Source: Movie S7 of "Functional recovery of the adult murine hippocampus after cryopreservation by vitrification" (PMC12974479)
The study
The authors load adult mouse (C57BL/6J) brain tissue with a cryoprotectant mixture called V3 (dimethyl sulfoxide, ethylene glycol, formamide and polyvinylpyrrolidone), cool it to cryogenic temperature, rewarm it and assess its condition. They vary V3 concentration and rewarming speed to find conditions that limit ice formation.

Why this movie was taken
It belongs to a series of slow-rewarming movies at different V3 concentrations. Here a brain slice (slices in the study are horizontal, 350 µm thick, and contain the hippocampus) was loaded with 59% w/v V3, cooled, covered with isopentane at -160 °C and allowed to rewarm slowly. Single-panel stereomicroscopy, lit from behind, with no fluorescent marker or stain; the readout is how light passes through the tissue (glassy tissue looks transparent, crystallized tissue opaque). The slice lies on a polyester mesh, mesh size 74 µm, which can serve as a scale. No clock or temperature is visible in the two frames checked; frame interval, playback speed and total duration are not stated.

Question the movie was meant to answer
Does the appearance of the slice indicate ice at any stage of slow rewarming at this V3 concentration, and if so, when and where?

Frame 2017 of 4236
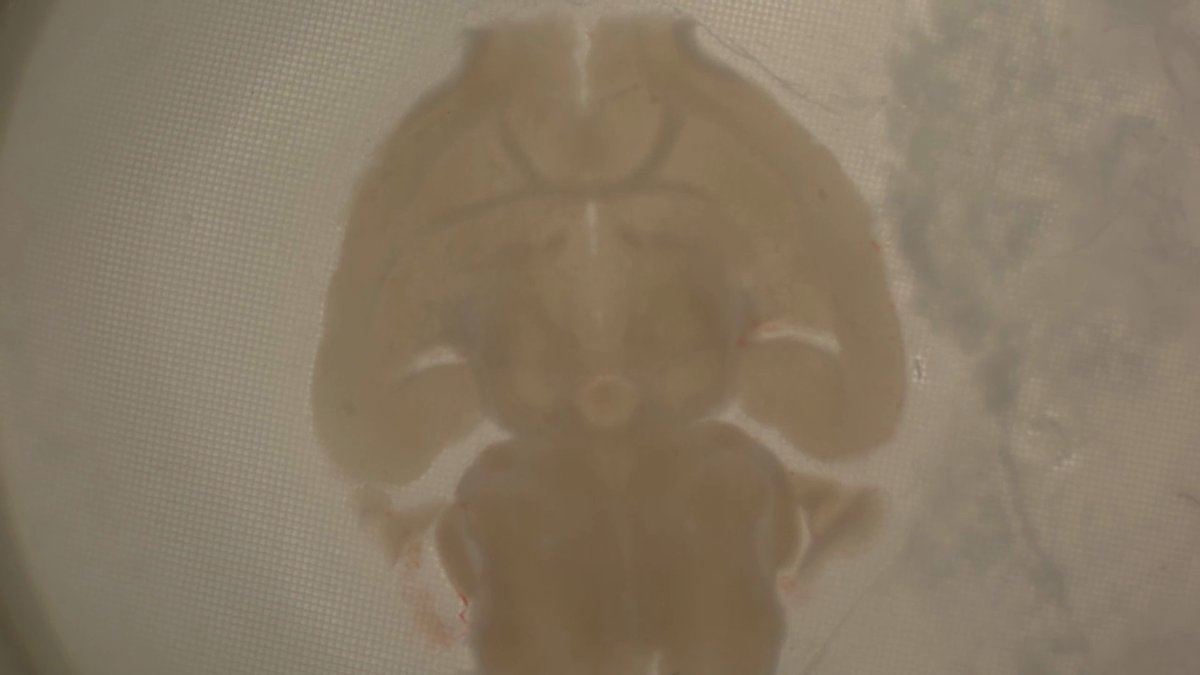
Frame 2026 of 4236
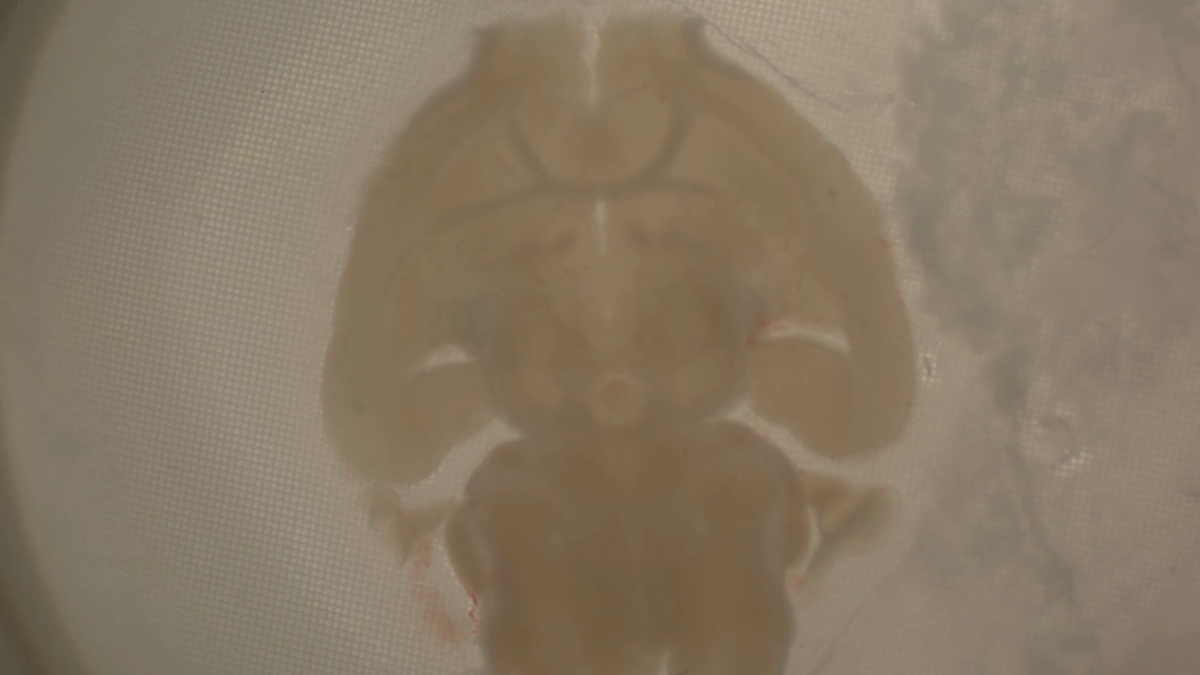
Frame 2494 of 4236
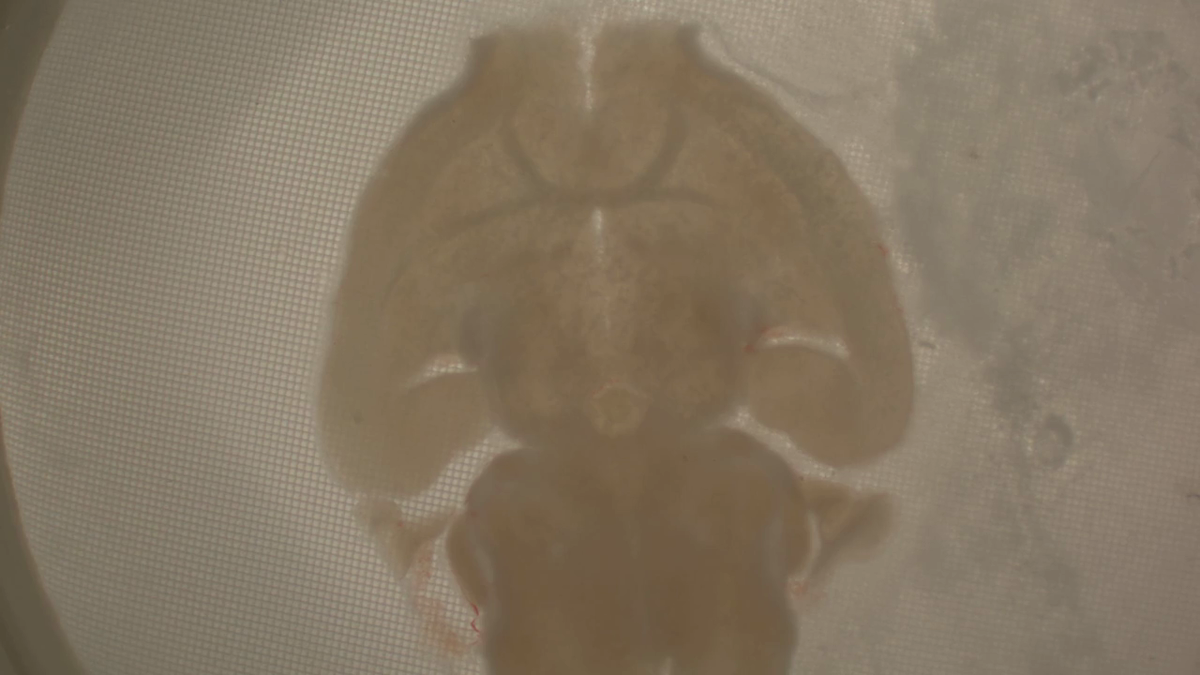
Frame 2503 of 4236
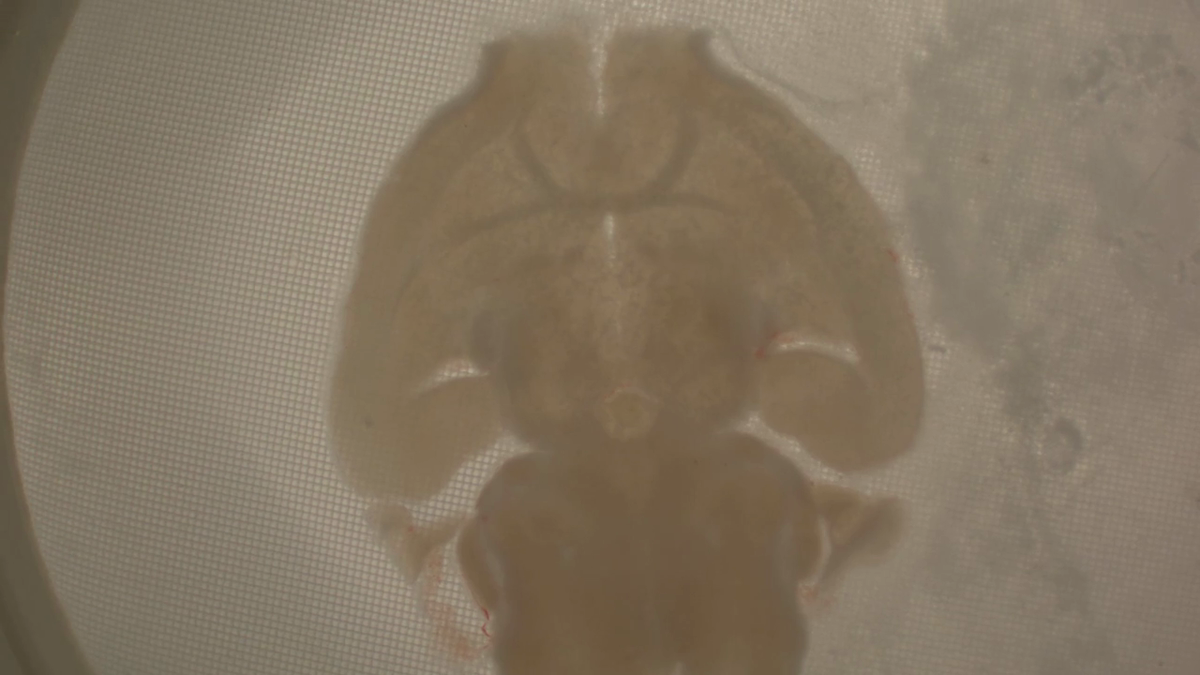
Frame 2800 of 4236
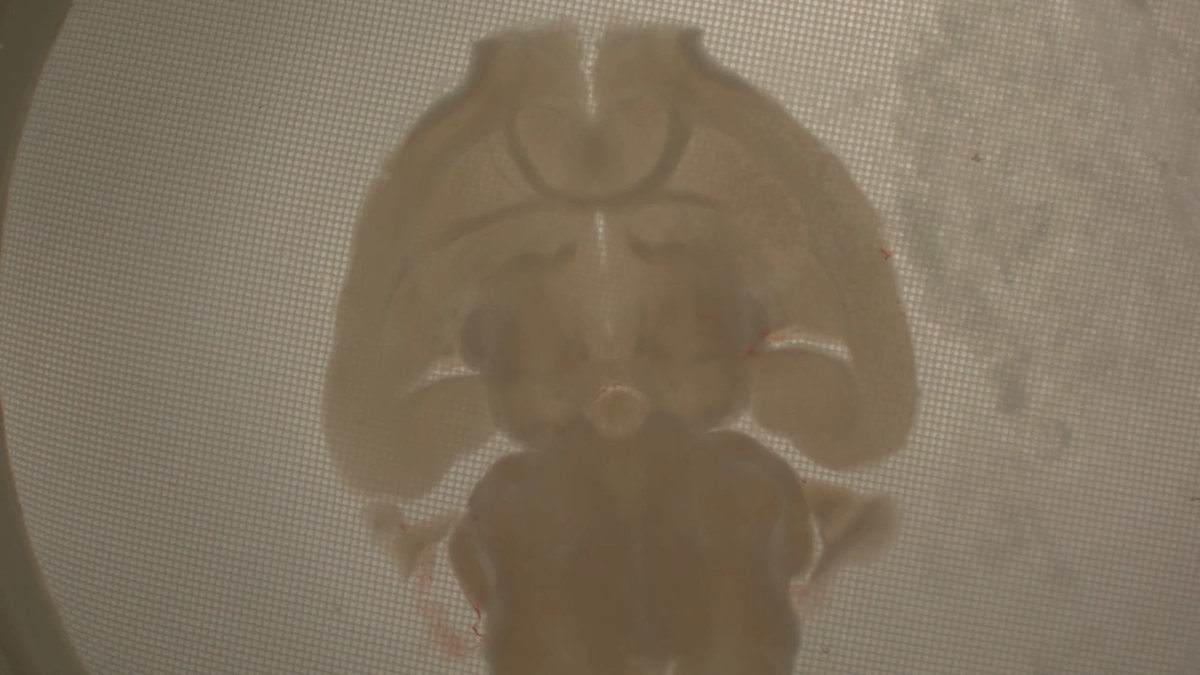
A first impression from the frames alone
A tiny rod beside the cortex turns through roughly a right angle and creeps rostrally while the slice stays still. Seen: a small rod is faint at 1934 and distinct at 2017, lying roughly parallel to the cortical edge. It is tilted at 2176-2418, nearly perpendicular to the edge at 2494-2539, and faint or gone by 2659. Its position also moves from slightly caudal of the ventricular cleft to about level with it, while the cleft and cortical edge stay fixed. The notes do not mention it. Inference: a slow, continuous rotation needs a deformable or flowing medium next to the tissue, so the rod may mark the onset of flow at the time the grain crosses the slice. It could be a frost needle, a fibre or a bubble-like dimple in a softening V3 film. If it floats freely in liquid isopentane, it reports only convection.

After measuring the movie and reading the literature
A drifting speck turns beside the thawing slice
As one frozen brain slice slowly warms, a single tiny rod lying just outside it turns through more than a right angle and slides along the tissue edge while the tissue and nearby residue stay still, most likely loose debris or frost moved by the liquid around it rather than an event in the brain tissue.

What cannot be tested comes first: the movie does not show which layer the rod lies in, what it is, or the temperature. Everything below rests on one rod in one movie.

The observation is confirmed. A small rod beside the caudal lateral cortex is faint near frame 1800, distinct by 1977 and followed until about 2713. After registration to the slice it turns about 115 degrees in one overall sense, with small backward slips of 2 and 6 degrees, and its centre moves 63 pixels rostrally, about eight mesh periods. Scene jumps near 2020 and 2500 do not account for the turn, although one 7.7-degree step lies close to the second. The cortex edge and residue move no more than 0.6 pixel per interval after 2129.

The mesh is sharp close to the rod while the medium further caudally is hazy. This zone shifts with the rod, with part of it left as a trail; late general clearing confounds the rows ahead. That the rod deforms or melts the hazy layer is inference.

Other things drift too. One clump in the same movie moves 33 pixels between 2241 and 2489, while a residue patch does not move and a ring moves 3. In S6 a speck and a clump drift. No rotating rod was found in four other slow-rewarming movies scanned with coarser sampling, and only one of the four had drifting items.

The interpretation is partly supported. Motion needs something mobile, but not the softening of V3. A rod in constant shear turns slowly when parallel to the flow and faster when across it; this fits with 3.1 degrees error, against 9.6 for constant spin. Two measurements speak against simple shear: making shear follow the measured drift worsens the fit to 4.2 degrees, and the ring is nearly still. Turning on the meniscus at the tissue edge, known for rods at curved liquid interfaces, would also take the rod from parallel to nearly perpendicular, but I did not fit it, and the rod overshoots by about 20 degrees. Acceleration alone is thus no evidence of falling viscosity.

The onset is close in time to the rise of grain in the slice, but the whole scene is warming and a scene jump overlaps it, so this is weak.

In what I searched and viewed, the paper does not mention the rod (Figs 1, S3, S4). Fig. S3 reports slight rewarming crystallization for this slice, a separate matter. I judge this an ordinary drifting piece of debris or frost. A thermocouple and inert rods in V3 without tissue would decide which layer moves.

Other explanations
(a) Flow or shear in V3 film or isopentane, 45 %: for and against as above. (b) Capillary turning on the meniscus at the slice edge, 35 %: goes from edge-parallel to roughly edge-perpendicular and stays close to the edge; sharp halo would fit a liquid lens. Against: late angles overshoot the local edge normal by about 20 deg (my estimate from a check edge coordinates); model not fitted. (c) Melting or dissolving frost that propels itself by surface-tension gradients, 12 %: halo, partial trail and disappearance fit; no composition evidence, and row y=385 refogs. (d) Softening of V3 through its glass transition, usable as viscosity readout, 5 %: the onset and late acceleration fit in kind, but rise is only several-fold, and constant shear alone gives an accelerating turn. (e) Dish movement, refocus or successive objects, 3 %: against, checks, though the 2513 step is near a jump.

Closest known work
Nearest opened: PMC10157885 (passages): simulated rods at curved fluid interfaces take parallel, perpendicular or oblique orientations; its introduction cites rods that rotate and migrate on curved interfaces. Same: a rod turning and moving at a liquid edge. Differs: colloidal simulation, no cold liquid or tissue. Left as new: only the setting, one rod beside a rewarming slice. PMC12144871 (opened): droplets leave open channels in a crystalline surfactant layer; resembles the clear zone, different chemistry and permanence. PMC4376522 (opened): ice in vitrification solutions by diffraction and DSC; no rod motion found. PMC3248516 (curvature-driven rod migration): tried, not readable. Abstracts only: PMC7880915 (Marangoni boats), PMC9226357 (probe rotation near a glass transition), PMC7716257 (frost on cryopreserved crystals).

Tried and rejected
Dish movement and refocus. Several successive objects. Bulk flow carrying everything (residue and cortex fixed). Constant spin and spin proportional to drift. A purely fixed cleared strip (partial trail remains). The S5 mover. Of 14 flagged S7 movers (191 tracks), several are parts of one clump or of line-like features and were not all verified, so I do not count them. Viscosity readout: not supported.

